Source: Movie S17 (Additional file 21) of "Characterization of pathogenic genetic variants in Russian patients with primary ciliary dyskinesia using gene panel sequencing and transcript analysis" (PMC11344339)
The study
The authors examine 21 Russian families diagnosed with primary ciliary dyskinesia (PCD), a disorder of motile cilia. They sequence a panel of ciliary genes, film living ciliated airway cells, and test what selected variants do to mRNA splicing.

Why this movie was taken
It is one of a set with one high-speed video per proband. It shows living respiratory epithelial cells from PCD-#17 II1, a 17-year-old girl homozygous for the frameshift c.704dup in ODAD4 (outer dynein arm docking machinery) and heterozygous for c.510+1G>C in ZMYND10. Cells were collected by brush biopsy (nasal or bronchial; which one is not stated for this movie), rinsed into saline and placed under a coverslip. Unstained phase contrast, 40x objective, so no colour reports a marker. Recorded at 124 frames per second and analysed as slow-motion video; the playback interval is not stated. Single panel; no clock, scale bar or labels in the two frames seen. The study filmed top and lateral views; which this is, is not stated.

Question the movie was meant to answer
Do this patient's cilia move, and if so, how and where along the epithelium?

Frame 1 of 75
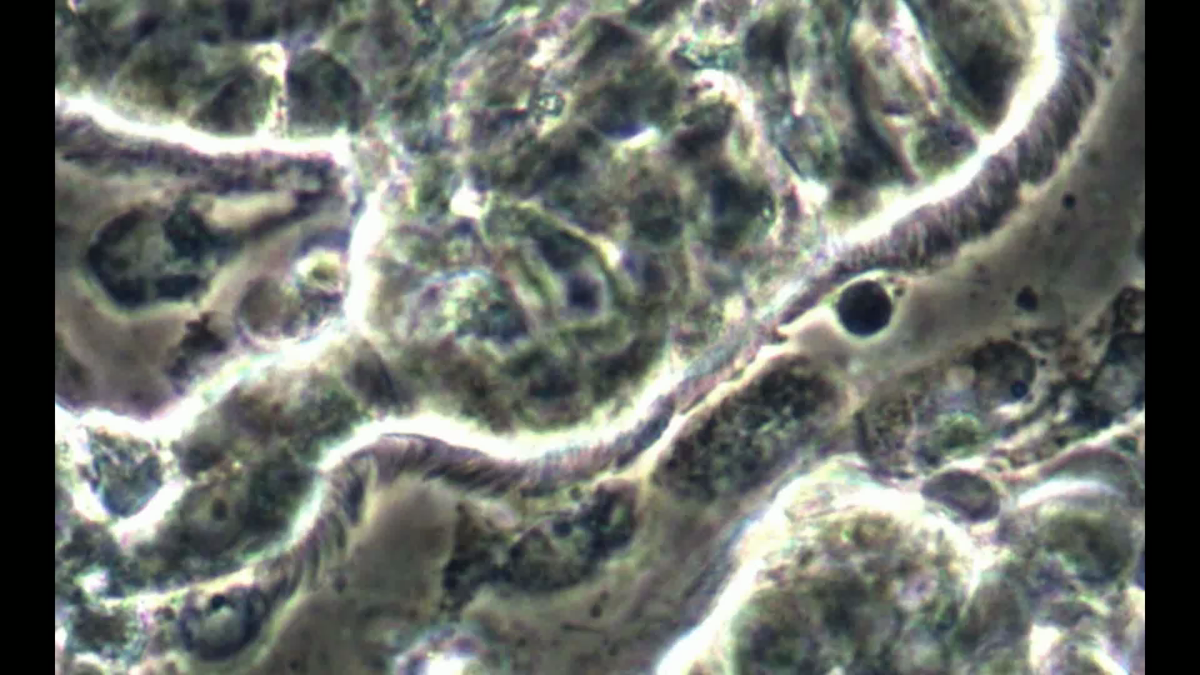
These are multiciliated airway cells in a brushed-off epithelial strip, seen largely from the side, with cilia projecting from their apical surfaces into saline. Normally each cilium bends as dynein motors slide its microtubule doublets. Outer arms supply most of the power and set beat frequency, inner arms shape the bend, and neighbouring cilia coordinate into waves that move mucus. ODAD4 helps anchor outer arms to the doublets, so this homozygous frameshift probably leaves cilia built but short of their main motor. ZMYND10 helps preassemble dynein arms in the cytoplasm; one altered copy alone would not be expected to stop beating.

The patient's cells have built cilia: a dense fringe lines much of the long winding margin and another epithelial fold, which argues against a general failure of ciliogenesis. Along the concave bend the cilia lean and curve in tapered tufts, whereas elsewhere they form a more even palisade. That curvature could be a beat caught mid-stroke, or stationary cilia resting bent or clumped; one frame cannot decide. Rounded cells and debris lie close to the fringe and could hinder cilia or reveal flow. The test is whether the shafts change angle, and whether any motion is a full sweep, a residual flicker or passive drift.

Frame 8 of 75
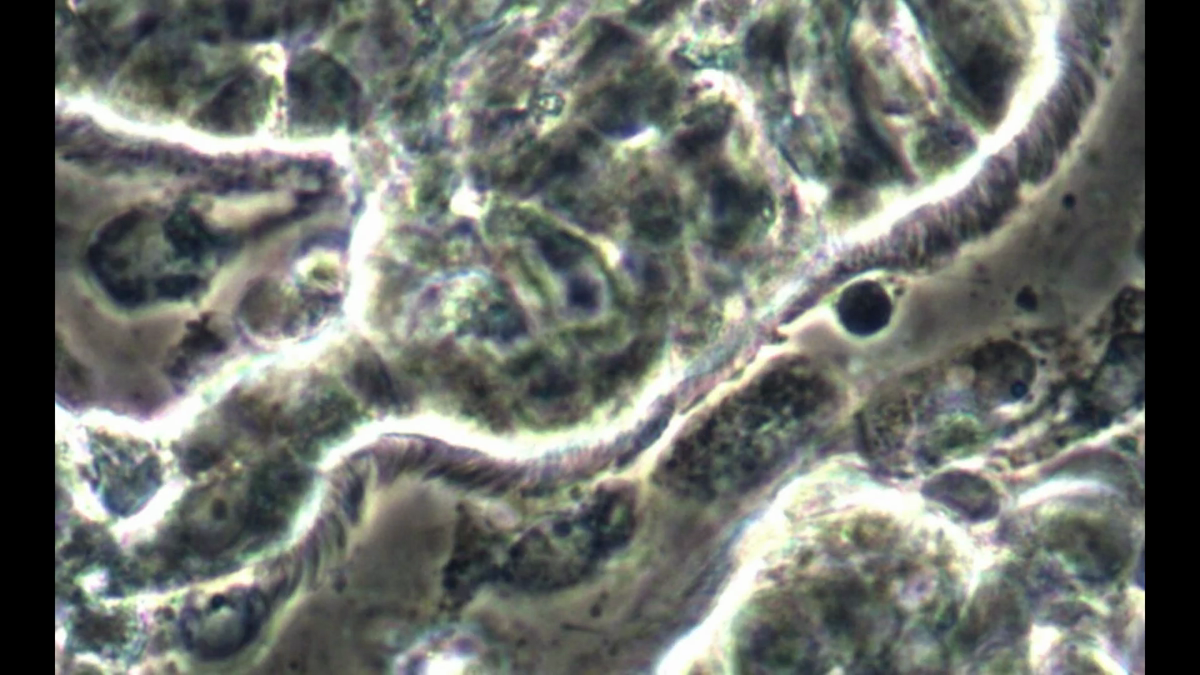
The cilia are not visibly beating over this interval. Along the concave bend the curved tufts keep the same lean, gaps and tips, and the palisade further along the strip keeps its outline, with no wave passing through either. This favours cilia resting bent over a beat caught mid-stroke.

If these are successive camera frames at 124 per second, about 56 ms has passed. Healthy airway cilia, known from other work to beat at roughly 8–15 Hz, would cover about half a cycle or more in that time, so a normal sweep should have shown. A very slow beat or a flicker too small to resolve remains possible. The rounded cells and small particles near the fringe also stay put, giving no sign of ciliary flow, though some may be stuck.

The stillness fits loss of outer-arm docking, with the remaining inner arms probably unable to drive a full stroke, but cell damage from brushing could also stop cilia.

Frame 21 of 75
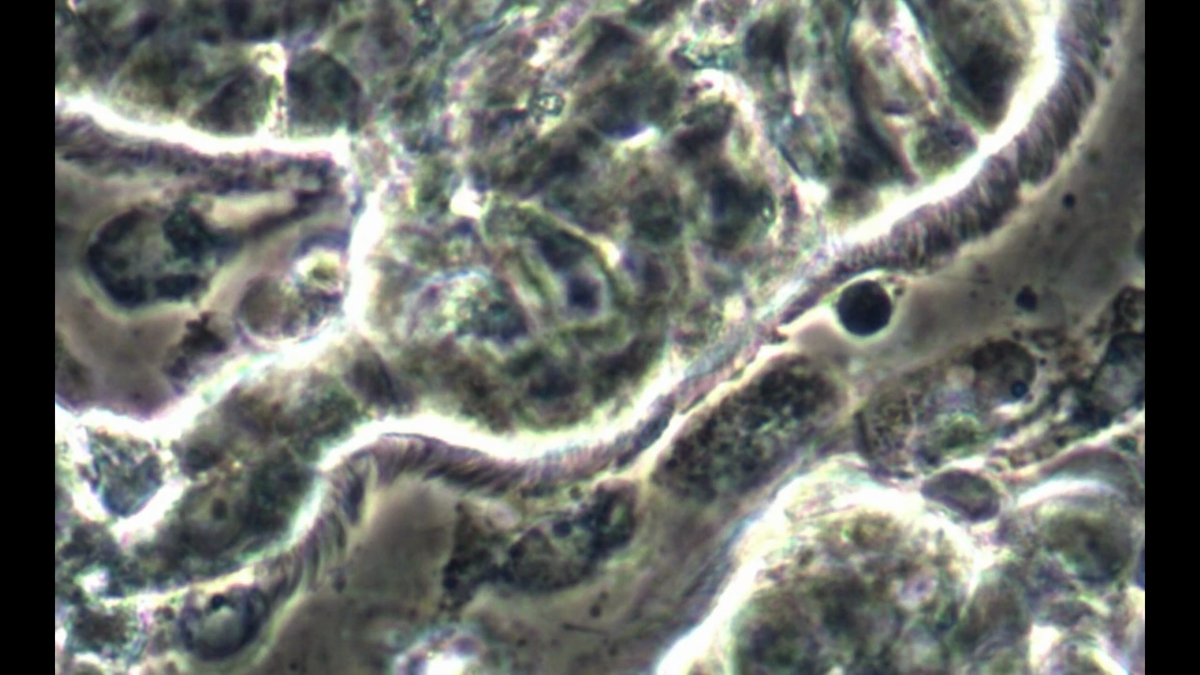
The cilia remain still on both epithelial folds. The curved tufts along the concave bend, the palisade on the main strip and the fringe on the other fold keep the same lean and outline throughout, so no stroke came and went in between.

If these are successive camera frames, this interval adds about 105 ms, for roughly 160 ms in all. A healthy 8–15 Hz beat would fit one to two cycles into that time, and even a beat of 2–3 Hz should have shifted the shafts visibly. A slower or intermittent beat, or a tiny tip flicker, is still possible.

Stillness shared by separate patches makes purely local obstruction by debris less likely, though damage across the whole sample could still stop cilia. In other patients, ODAD4 loss leaves cilia without outer arms and mostly immotile, sometimes with residual flickering. This fits that pattern, but the movie cannot show the arms themselves.

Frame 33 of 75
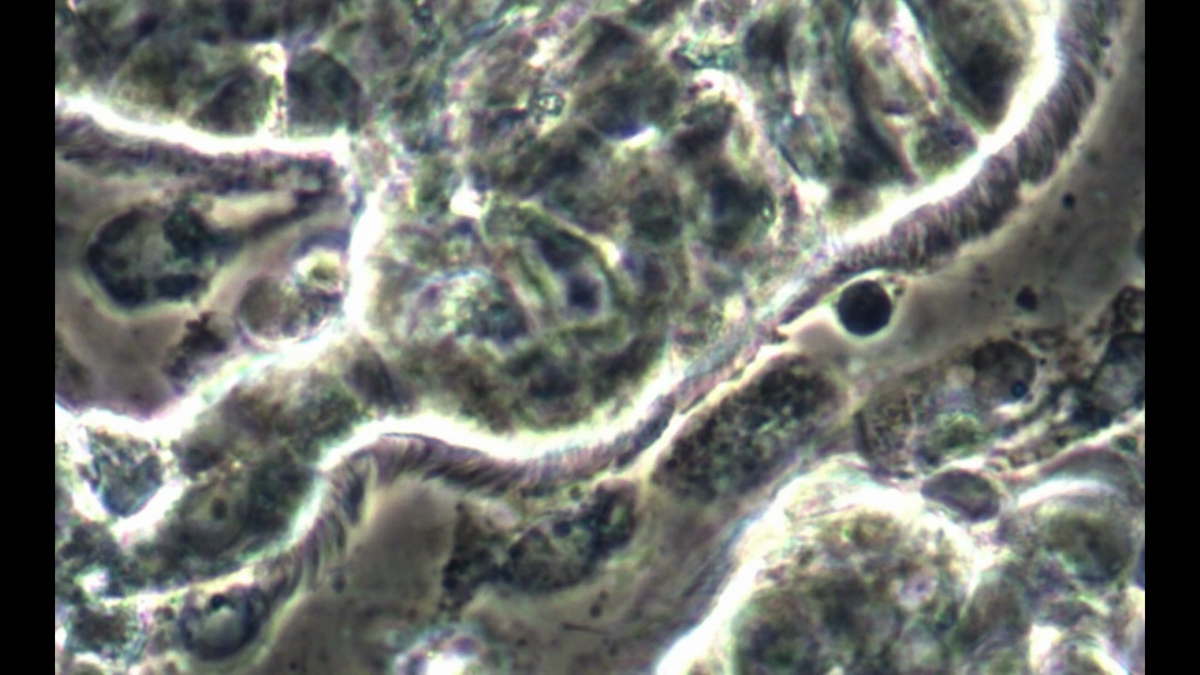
The cilia stay immotile, with no stroke, twitch or travelling wave on either fold. In the cleft between folds, the fringe keeps its outline and the rounded cells beside it are not jostled, as they would probably be if neighbouring cilia were pushing on them. The curved tufts at the bend also hold the same lean.

If these are successive camera frames, about 97 ms has been added, making roughly 260 ms in all. A healthy 8–15 Hz beat would have completed about two to four cycles, and even a 2 Hz beat about half of one. Only very slow or intermittent beating, or sub-resolution flicker, now remains plausible.

The fixed curvature probably reflects axonemes resting bent or leaning on one another, without enough dynein force to drive the next bend. In the airway, such cilia could not propel mucus, leaving clearance largely to coughing. Sample-wide damage still cannot be excluded.

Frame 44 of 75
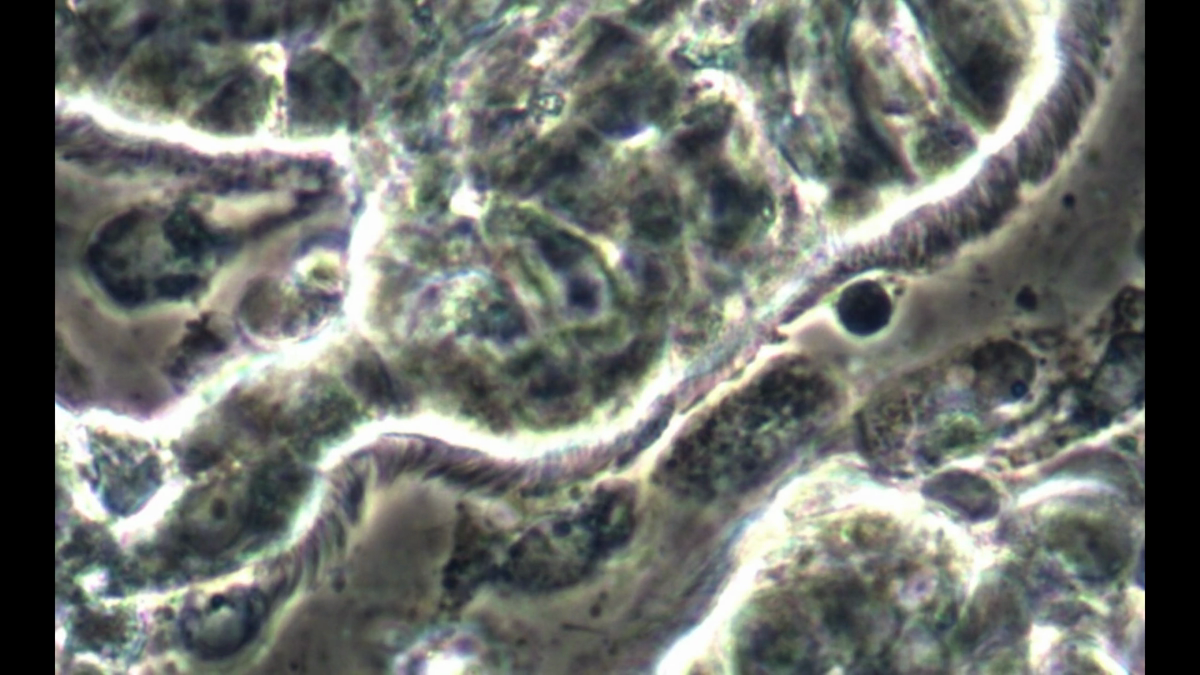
The cilia stay immotile. At the concave bend each tapered tuft keeps its curve and spacing, and the fringes on both folds hold their outline, with no stroke or wave. If these are successive camera frames, the interval adds about 89 ms, roughly 350 ms in all. That is enough for about three to five healthy beats and about a third of a 1 Hz cycle, so intermittent beating or very fine flicker is the main remaining alternative.

The small particles lying between the folds do not travel or turn either; they keep their places to within a few percent of a cilium's length. Particles about a micrometre across, free in saline, should jiggle visibly by Brownian motion over this time, so these are probably held in mucus or stuck to the glass. Held particles make poor flow markers, so their stillness adds little to what the cilia themselves show.

The result remains consistent with outer arms failing to dock when ODAD4 is lost, leaving inner arms unable to sustain bending. It does not separate that genetic cause from sample-wide damage.

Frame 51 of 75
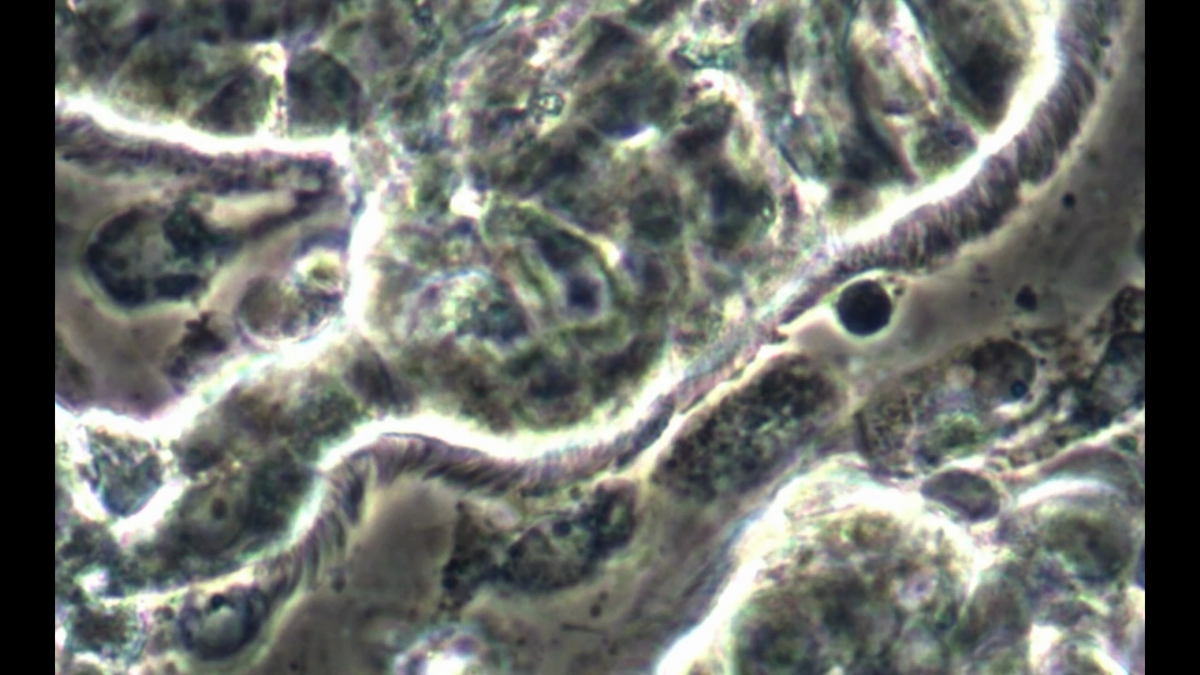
The cilia remain immotile, and no patch has started to beat. The fringe lining the cleft keeps its outline beside the rounded cells, and the curved tufts and the palisade on the main strip hold the same lean. If these are successive camera frames, another 56 ms brings the total to about 400 ms, enough for roughly three to six healthy beats.

The pattern also argues against PCD defects that leave cilia visibly beating, such as the slowed, rotating beat of patients with a central-apparatus gene (RSPH4A) defect (PMC11011699). It is less telling about DNAH11, because loss of that outer-arm motor can leave cilia anything from hyperkinetic to almost static, even among siblings with the same variant (PMC7690114). Near-complete stillness fits broad loss of outer-arm force, as expected when ODAD4 docking fails. Dying cells short of ATP would look similar, so the genetic cause remains an inference.

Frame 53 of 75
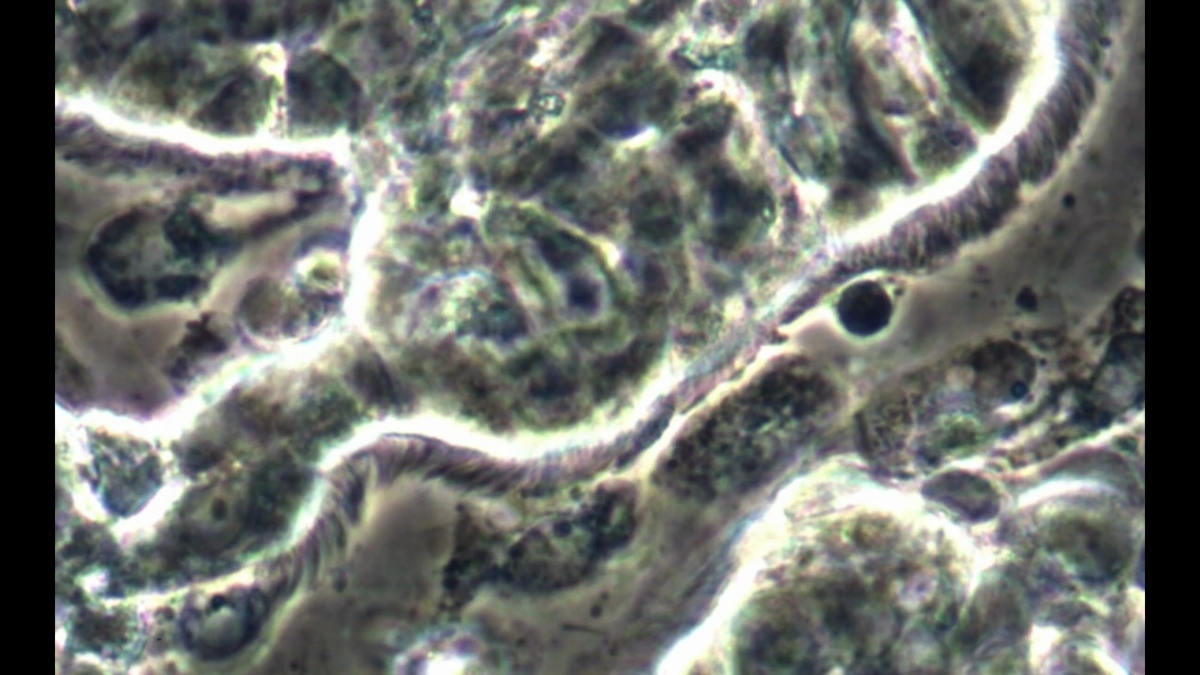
The cilia remain immotile: the tufts at the concave bend keep the same curve, gaps and tips, and the fringes on both folds do not move relative to the cells that bear them. Cilia and cell bodies do shift together by under one percent of a cilium's length, which is movement of the image or preparation, not a stroke.

If these are successive camera frames, only about 16 ms has passed, roughly an eighth to a quarter of a healthy 8-15 Hz cycle, so this step alone adds little. A regular beat could look still if sampled at the same phase each time, but the shafts have now matched across many unequal gaps, making a rapid, stiff beat of visible size unlikely. The image renews only about every three or four frames, so a very small, brief flicker could be smoothed away, and pauses longer than the recording also remain possible. The reading of too little dynein force to bend the axonemes, probably from failed outer-arm docking, is unchanged.

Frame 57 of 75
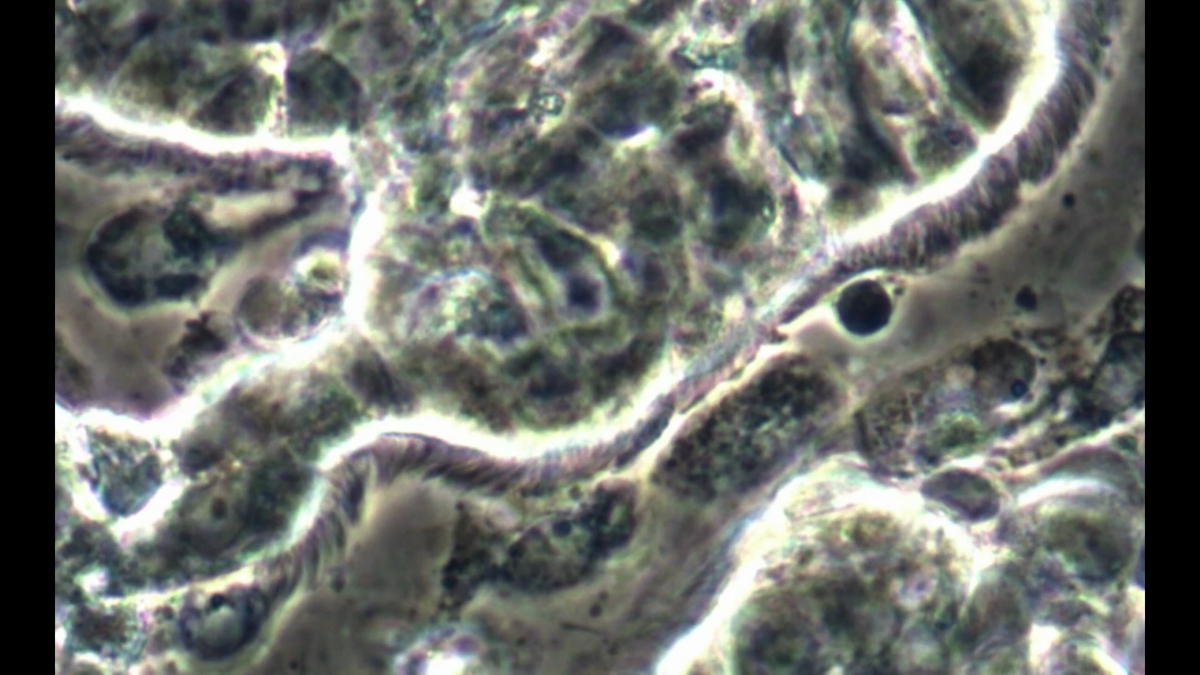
The cilia remain immotile on both folds. The curved tufts at the concave bend keep their lean and the gaps between them, and no stroke begins in the palisade or in the fringe lining the cleft. If these are successive camera frames, this step adds about 32 ms, or a quarter to half of a healthy 8-15 Hz cycle, for roughly 450 ms in all. The cell bodies beneath the tufts and the rounded cells in the cleft also hold their positions, so neither beating nor visible flow is pushing on them.

The epithelial cells behind the bend still have defined outlines, one with what is probably a nucleus and nucleolus, so they have not obviously disintegrated. That slightly weakens gross damage as the explanation, but intact shape does not prove they have ATP. Failed outer-arm docking remains the likelier, unproven cause.

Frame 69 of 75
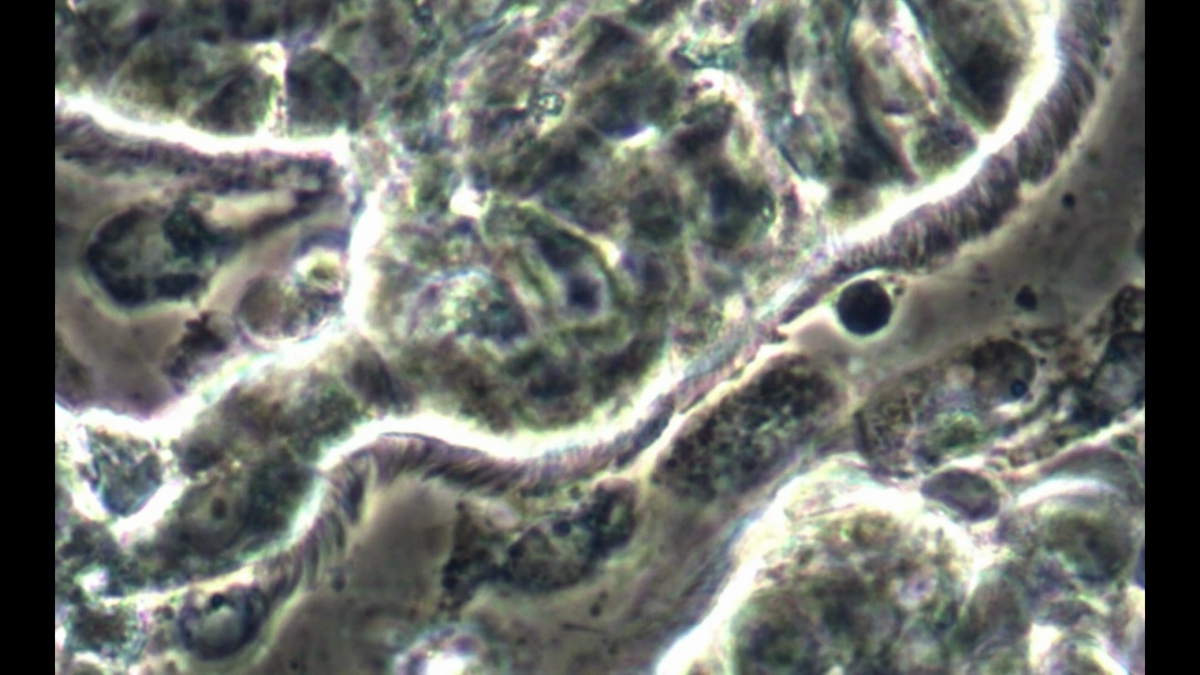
The cilia remain immotile on both folds: the curved tufts at the bend keep their lean, gaps and tips throughout, and no stroke or wave crosses the palisade or the cleft fringe. If these are successive camera frames, this step adds about 97 ms, for roughly 550 ms in all. That would hold about four to eight healthy beats, and even a 1 Hz beat would have gone through about half a cycle.

The small particles between the folds again keep their places and tilt, and a speck just beyond the tuft tips moves by no more than about one percent of a cilium's length. Cilia beating this close would be expected to shake or sweep that speck even if it sat in soft mucus, so its near-stillness agrees with the immotile shafts. Firm attachment to the glass would also hold it, so the shafts remain the stronger evidence.

So the answer so far is no visible beating anywhere along this epithelium. Failed outer-arm docking fits, but long pauses or ATP loss remain possible.

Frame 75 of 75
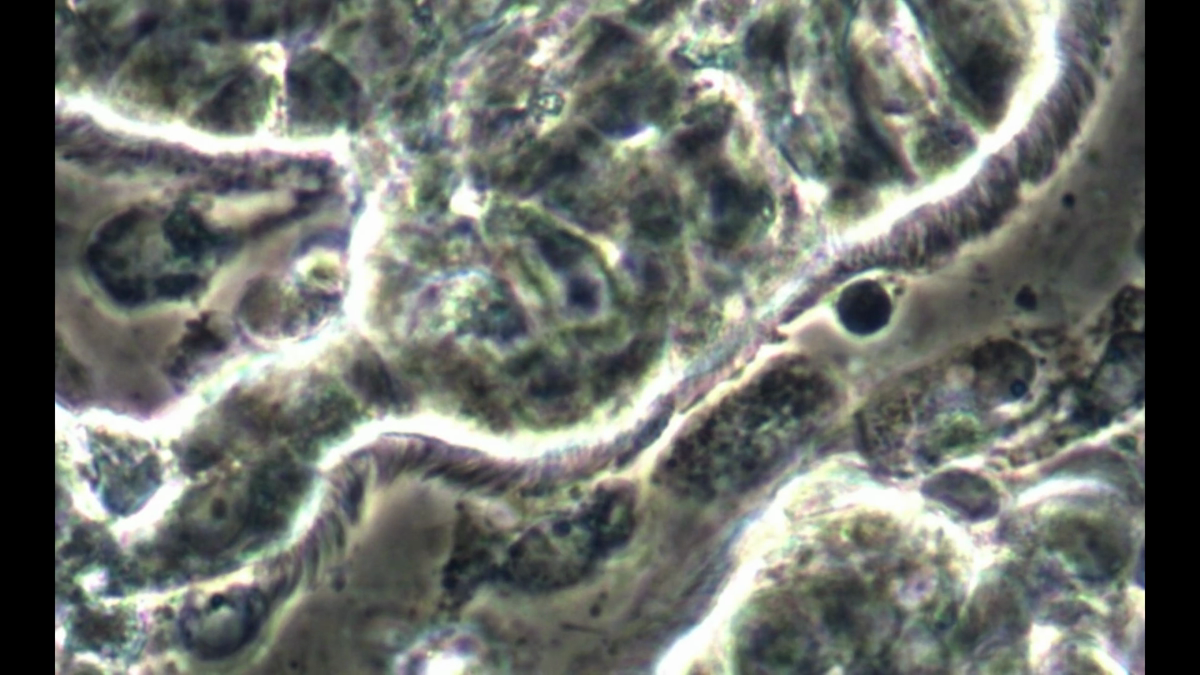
The cilia end the recording as they began it, immotile on both folds. The tufts at the bend, the palisade and the cleft fringe all hold their lean through this last stretch, and the rounded cells in the cleft are not pushed. If these are successive camera frames, it adds about 48 ms, for roughly 600 ms in all, or about five to nine healthy beats.

So this patient's epithelium has built cilia, but none visibly beats. ODAD4 loss explains this well: without docking, outer arms are probably missing from the doublets, and the inner arms alone cannot keep the bending cycle going. Stillness alone cannot single out ODAD4, because in other patients losing both ZMYND10 copies removes outer and inner arms and also stops cilia. Her genotype, with only one altered ZMYND10 copy reported, makes ODAD4 the likelier cause. Pauses longer than the movie, unresolved flicker and ATP loss remain possible.

